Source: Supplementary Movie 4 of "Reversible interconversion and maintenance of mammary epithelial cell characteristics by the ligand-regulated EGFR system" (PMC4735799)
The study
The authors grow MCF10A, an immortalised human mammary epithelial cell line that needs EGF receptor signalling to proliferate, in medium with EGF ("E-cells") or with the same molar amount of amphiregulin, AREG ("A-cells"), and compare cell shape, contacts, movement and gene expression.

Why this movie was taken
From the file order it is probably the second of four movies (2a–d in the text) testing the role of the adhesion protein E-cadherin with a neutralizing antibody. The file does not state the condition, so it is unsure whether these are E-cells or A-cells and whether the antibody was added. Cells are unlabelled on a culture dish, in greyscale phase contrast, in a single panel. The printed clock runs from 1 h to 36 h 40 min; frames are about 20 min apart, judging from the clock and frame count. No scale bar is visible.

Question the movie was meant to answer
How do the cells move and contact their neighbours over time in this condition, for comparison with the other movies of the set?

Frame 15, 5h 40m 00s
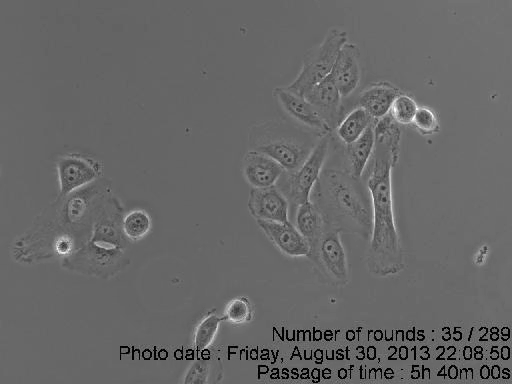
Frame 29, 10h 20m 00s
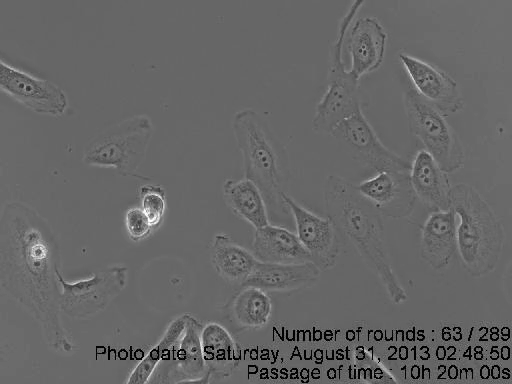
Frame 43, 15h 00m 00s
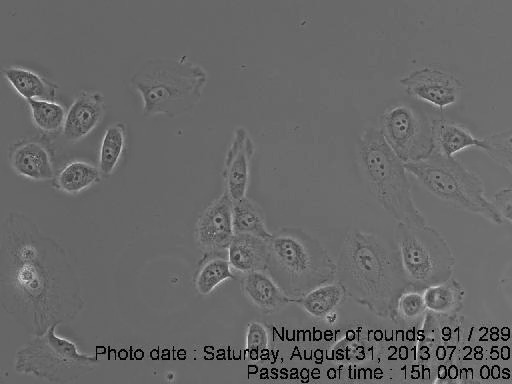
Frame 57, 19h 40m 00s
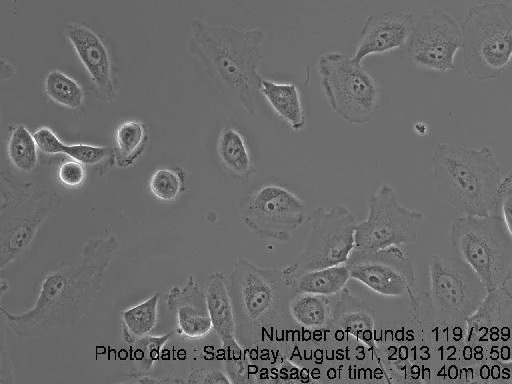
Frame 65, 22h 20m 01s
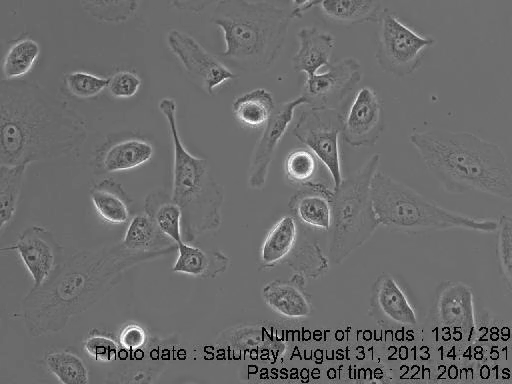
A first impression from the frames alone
Divisions repeatedly leave one daughter stacked on its sister or neighbour, suggesting that spindles often tilt out of the plane. The notes treat the perched daughters one at a time. Together they form a recurring pattern: a small ringed or out-of-focus body sits over a spread or spreading cell soon after rounding at 8 h 40, 23 h 20, 27 h 20 and 34 h. The bodies at 2 h and 5 h look similar. In other epithelial work, E-cadherin contacts help orient the spindle parallel to the substrate. Frequent stacking could therefore be a second readout of weak or blocked E-cadherin, independent of whether contacts break. This link is inference. Poor re-adhesion of a daughter lifted by chance, or strongly retracted mothers, would look the same. Most divisions seen here still give side-by-side pairs.

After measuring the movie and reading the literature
Dividing cells sometimes leave one daughter perched
In this movie 7 of 48 scored divisions of human breast cells left one daughter raised above or beside the other, about as often as in the same cells without the E-cadherin antibody (5 of 31), so the antibody did not measurably change it and a tilted spindle was not shown.

Two things the claim needs were not available. Spindle tilt cannot be tested: there is no spindle label or z-stack, and frames are 20 minutes apart. The antibody test within EGF-grown cells came out against the claim.

What is seen is this. Most divisions settle side by side, but after 7 of 48 scored divisions in this movie one daughter sits at a different focal level. Four of the six named examples hold. At 8h40, 23h20, 27h20 and 34h the first frame after the round mitotic cell shows two overlapping daughters at unequal focus; at 23h20 they are almost exactly superposed. At 2h the "stack" is a mitotic cell beside a contracted neighbour, and its daughters then lie flat. At 5h a side-by-side pair respreads unequally.

The companion movies are the useful comparison. By file order, supplementary layout and appearance this movie is EGF-cells with E-cadherin antibody (inferred). Divisions were pooled and scored from shuffled, unlabelled strips, though I had seen labelled strips first. Perched daughters followed 7 of 48 divisions here, 5 of 31 in EGF-cells with control IgG, and 14 of 86 in amphiregulin-cells with antibody. In these EGF-cell movies stacking therefore does not report the antibody.

Amphiregulin-cells with control IgG form tight islands and look different. Their mitotic cells mostly stay low, with metaphase plates seen edge-on, and of about 47 divisions none, or two on a generous reading, left a clear perched daughter. Against antibody-treated amphiregulin-cells this gives p = 0.002, but 0.051 on the generous score; against EGF-cells with IgG, 0.008 and 0.107. The contrast is one field per condition, used a different and unblinded detector, and low mitotic cells make perching harder to see. E-cadherin contact as the cause is a possibility, not a result.

Late respreading of one daughter or simply taller rounding could produce much of the pattern, and some perched daughters here do follow side-by-side divisions.

In the passages and figures examined, including Supp. Fig. 7 for this experiment, the source paper reports lost contacts and faster movement but nothing on division plane or stacking. The principle is published: L-cells lacking E-cadherin divide at random angles to the substrate, and E-cadherin acting through LGN makes spindles parallel to it (PMC5216124). What remains new is a set of counts in MCF10A.

Verdict: a real minority behaviour, misread in two of six examples, not measurably changed by the antibody in EGF-cells, with its cause untested.

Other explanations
1) Delayed re-adhesion of one daughter after a flat division. For: frames 3-7 and 11-13 here; one-frame asymmetries in A + IgG at about f17, f76, f81, f97. Against: overlap already in the first post-mitotic frame at 24, 68, 80, 100, though 20 min is long enough for climbing. About 30% as sole cause.
2) Mitotic height and visibility, not spindle angle. E-cells and antibody-treated A-cells round into tall bright spheres; A + IgG cells mostly divide low in the sheet, where perching is harder to see and a different detector was needed. Not excluded; about 45% as a major contributor to the A-cell contrast.
3) Weak cell-substrate adhesion. Not measured. PMC4949487 points the other way: stronger adhesion gave more tilt in HeLa and MDCK, and mean angles were only about 3-10 degrees, too small to stack daughters. About 10%.
4) Chance overlap with neighbours. Explains the 2h event fully; does not explain isolated cells at frames 24 and 68.
5) Dying or loose cells. Possible for the daughter that stays round from frame 100 to 108; at 68-70 and 80-84 the cells respread. Minor.

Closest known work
Nearest, opened: PMC5216124. E-cadherin recruits LGN to contacts. L-cells without E-cadherin have random spindle angles relative to the basal surface; E-cadherin expression biases spindles parallel to the monolayer; a D758A mutant or LGN knockdown abolishes this. MDCK T151 angles are also measured. Same: in-plane division depends on E-cadherin. Differs: spindles imaged directly, other cell lines, not MCF10A with a neutralizing antibody, no count of perched daughters. Left as new: only the counts in MCF10A, without spindle evidence.
PMC4949487 (opened): focal-adhesion strength sets small spindle tilts in HeLa and MDCK. Same: tilt out of the substrate plane. Differs: substrate adhesion, small angles, no stacking.
Not opened, abstract openings only: PMC6115016 (E-cadherin loss randomizes spindles in mouse prostate); PMC4323648 (integrin-linked kinase orients spindles to the substratum); PMC4560831 (JAM-A and planar spindles).

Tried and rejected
Reader's 2h event as a stacked daughter: rejected. Reader's 5h event as a stack at cleavage: not supported, the pair starts side by side. Antibody raises stacking within E-cells: no difference, p = 1.0 strict and 0.78 broad. Both antibody movies pooled against E + IgG: no difference, p = 1.0 for both criteria. One ring detector for all movies: rejected for A + IgG, where it gave only 6 usable divisions. Untreated A-cells (s3): outline detector gave 175 tracks, many of them not divisions; unscored. Untreated E-cells (s2): viewed only.

